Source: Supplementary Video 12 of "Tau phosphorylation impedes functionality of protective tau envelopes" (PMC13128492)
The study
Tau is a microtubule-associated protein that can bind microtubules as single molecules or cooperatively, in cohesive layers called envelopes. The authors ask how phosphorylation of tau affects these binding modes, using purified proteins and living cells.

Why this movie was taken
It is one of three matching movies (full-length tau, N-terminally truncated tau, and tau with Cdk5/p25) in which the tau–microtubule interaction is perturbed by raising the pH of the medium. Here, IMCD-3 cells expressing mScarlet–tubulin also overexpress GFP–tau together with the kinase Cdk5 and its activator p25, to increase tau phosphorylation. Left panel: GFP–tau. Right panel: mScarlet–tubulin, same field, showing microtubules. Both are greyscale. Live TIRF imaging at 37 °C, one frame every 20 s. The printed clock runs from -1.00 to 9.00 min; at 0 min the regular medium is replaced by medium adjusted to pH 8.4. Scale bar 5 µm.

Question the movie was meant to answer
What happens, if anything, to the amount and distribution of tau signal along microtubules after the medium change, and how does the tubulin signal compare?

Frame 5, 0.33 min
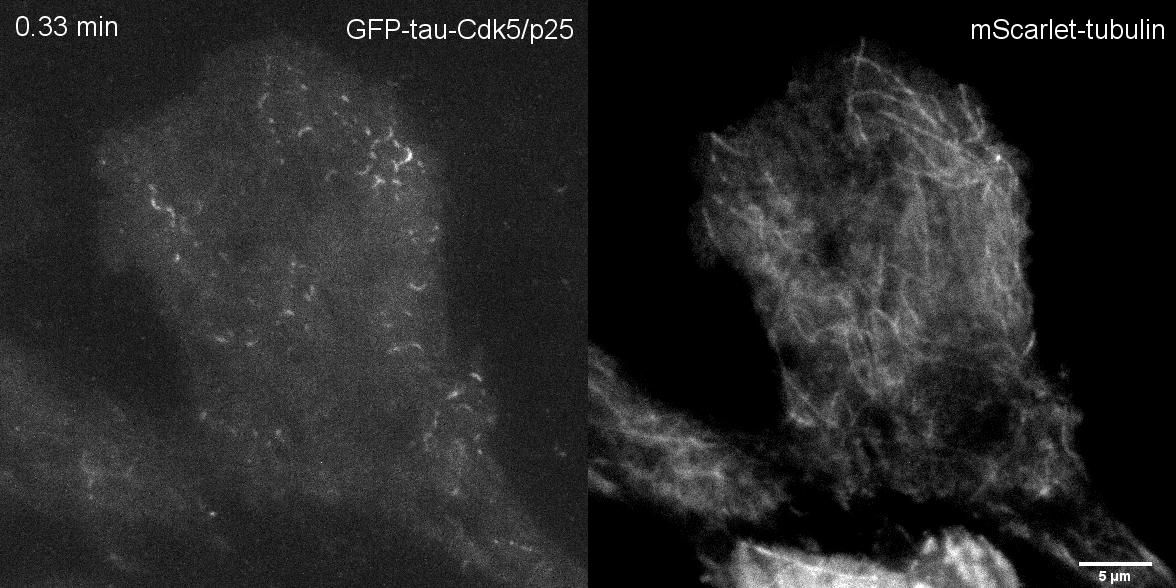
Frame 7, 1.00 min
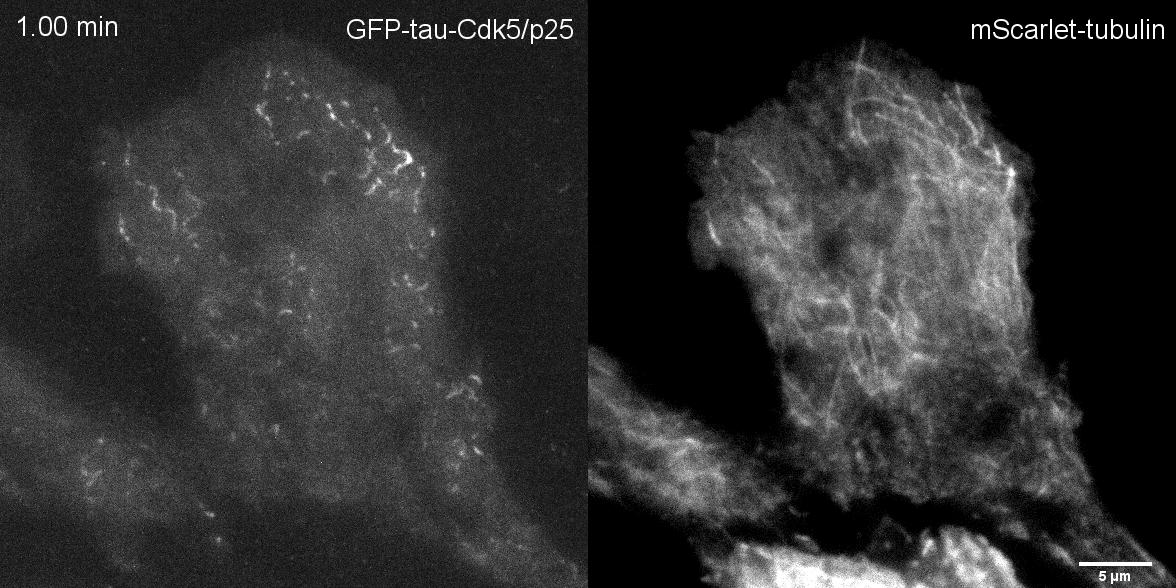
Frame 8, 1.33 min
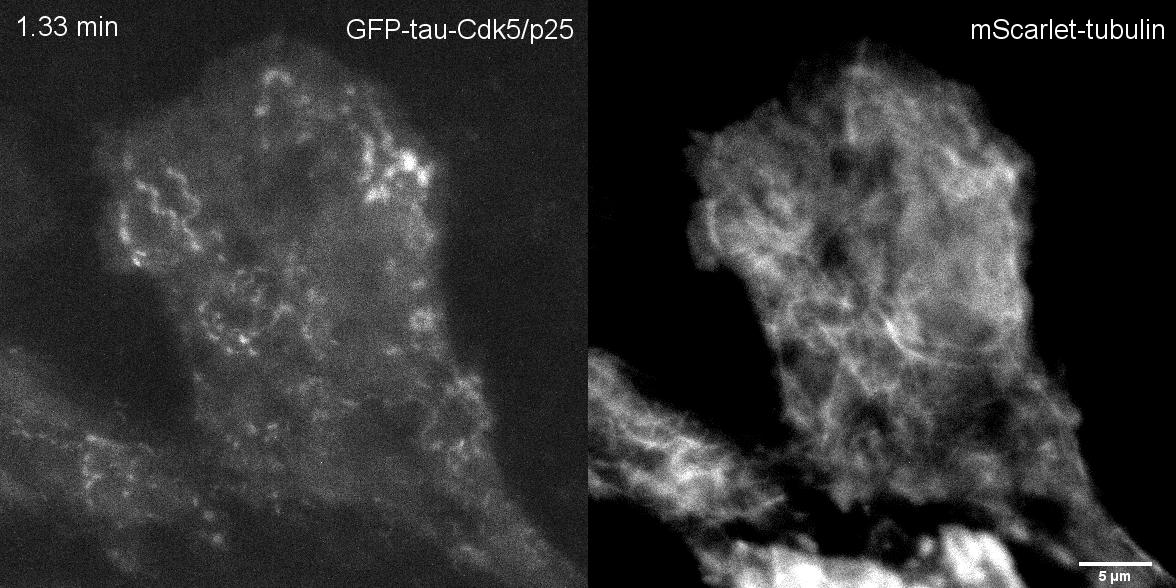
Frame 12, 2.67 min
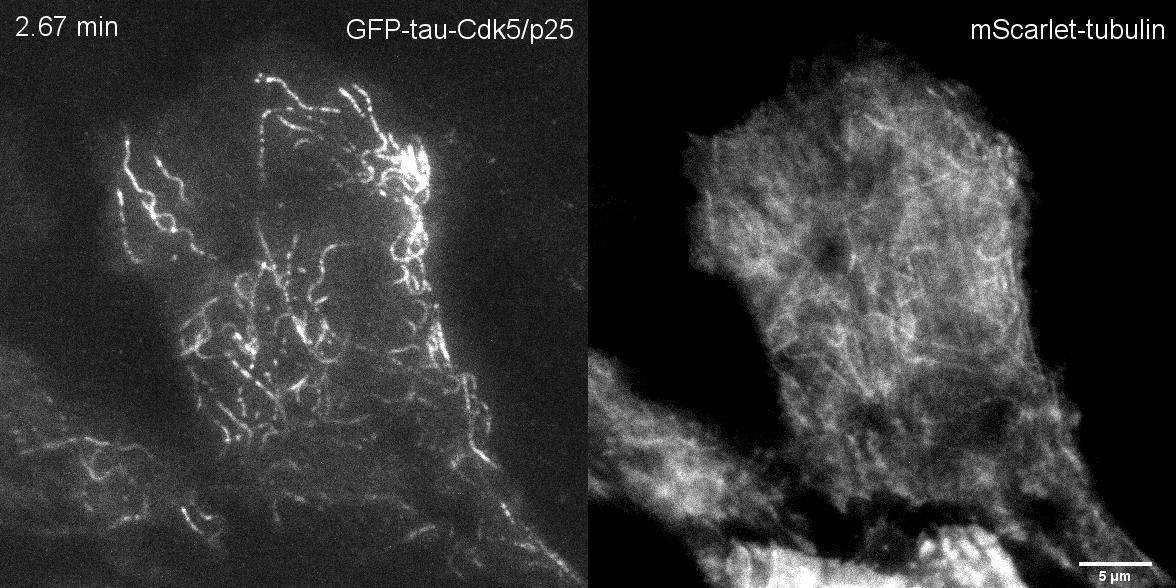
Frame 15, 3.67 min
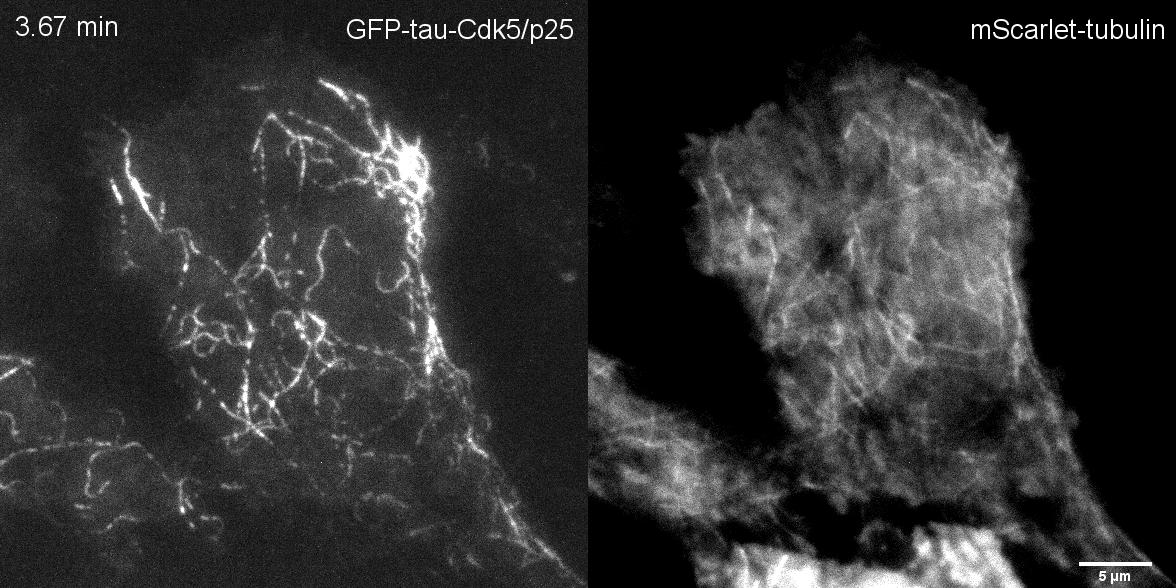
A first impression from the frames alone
Tau returns at about twice its starting bound signal, and more segmented, with no medium wash-back. Seen: bound GFP-tau collapses within 20 s, is near baseline by 1.67 min and about double by 6 min. It ends as bright segments separated by dim gaps, where baseline coats were more continuous. Tubulin filaments gain far less. Established: cells can correct alkaline loads, and tau can bind cooperatively. Inference: simple pH correction predicts a return to baseline, not an overshoot with a new pattern. The cell may overshoot to acid, release may reset tau phosphorylation or lattice state, or microtubules may move into the TIRF field.

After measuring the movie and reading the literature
Tau returns brighter and patchier in one cell
After an alkaline medium change stripped tau from microtubules, one of the four cells measured regained about 1.6 to 2 times its starting summed tau signal in brighter, gapped patches; its neighbour and the cells in two matching movies did not, and per microtubule the gain was only about 1.1 to 1.4 times.

The causes the first reader offered cannot be tested here: the movie has no pH sensor, phospho-tau stain, depth stack or same-pH exchange. What can be tested is how large and how common the overshoot is.

It is one cell in four. In the main cell tau leaves microtubules within a frame, summed bound tau drops to about a third, is near baseline at 1.67 min and reaches 1.8-2.0 times baseline at 6 min; a second method gives 1.6-1.75. The dimmer cell in the same dish never regains baseline and sinks to about a quarter. Full-length tau ends near 0.8 and truncated tau near 0.9.

Per microtubule the gain is modest. Tau over tubulin rises 1.3-1.4-fold on filaments picked by tau, but only 1.1-1.3-fold on filaments picked by tubulin. The tau-picked ratio also creeps up in cells that do not overshoot. Leaving out areas near clipped pixels removes or reverses the gain; that test is biased low, but shows the excess sits in the brightest patches. The cell's centre is back at baseline by 9 min.

Part of the excess may be visibility. Total GFP near the glass, free and bound, climbs about 1.7-fold before binding overshoots, and tau filaments look slightly sharper late. Against this, tubulin on tau filaments does not brighten, though bleaching could hide a rise.

The patchier coat is seen in the percentile contrast (4.5 to 7.2-7.5) but not consistently in hand traces or in the loosest tubulin mask, and baseline coats already had dips. The paper itself reports patchy return and plots a higher coefficient of variation at 9 min over 25 cells. It prints this very cell, brighter and beaded at 9 min.

The population mean returns to about 1.0 with s.d. bars to about 1.4-1.5, so this cell lies at or above the top of that spread. What remains new is narrow: one cell whose patches end brighter, against the statement that patch density stays constant. Recovery without wash-back is not surprising in NaOH-adjusted bicarbonate medium under 5% CO2.

Verdict: return real, segmentation already in the paper, overshoot a single-cell departure most likely due to cell variation plus visibility. Per-cell tau/tubulin across the 25 recorded tau-Cdk5 cells, with a same-pH exchange in cells, would decide it.

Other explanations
1. True overshoot of tau density on microtubules in this cell (rebound cytosolic acidification, tau dephosphorylation or lattice change): about 17%. For: tau/tubulin x1.13-1.44 in six of six mask settings; p90 x1.5 with dim parts unchanged. Against: 0 of 3 other cells; gain vanishes when areas near clipped pixels are left out (x0.74-1.16, biased low); population mean about 1; mechanism untested.
2. Movement toward the glass, tilt or refocus as the whole cause: about 14%. For: frame 8 defocus, intensity steps, total GFP rise, narrower late tau filaments; neighbour loses both channels. Against: tubulin on tau filaments does not rise.
3. GFP brightening at high pH as main cause: under 1%. EGFP is already mostly fluorescent at neutral pH (established knowledge, not looked up); the full-length cell's total GFP fell.
4. Display rescaling or repeated frames: under 1%. Background steady, every frame differs.
On 'no wash-back': bicarbonate medium set to 8.4 with NaOH in 5% CO2 may drift back by itself (established chemistry; not measured).

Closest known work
PMC13128492 (source, opened) is nearest: same cell printed, patchy return and higher CoV at 9 min. Left as new: only that this one cell ends above baseline with brighter patches.
PMC13619133 (opened by passages): hyperphosphorylated tau does not form envelopes and dissociates faster; cites taxol and elevated-pH patchiness; no overshoot in the passages read.
PMC13714281 (opened by passages): phosphorylation lowers affinity and dwell time in envelopes in vitro; no strip-and-return in the passages read.
Refs 30 and 31 of the source on tau and pH were not found by title search and not opened.

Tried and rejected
Skeleton-branch CV: 2-8 usable branches per late frame, not relied on. Whole-field mask: mixes two cells with opposite behaviour. Hand traces: no consistent CV rise. Added on review: three thresholds, tubulin-defined masks, removal of areas near clipped pixels, and filament width; these shrank the per-filament gain, and the tau-only ratio of about 1.4 is no longer used as the headline. Filament width in the deltaN movie rises to about 8 px and some neighbour tubulin widths reach 14-16 px, so width is a weak focus test.

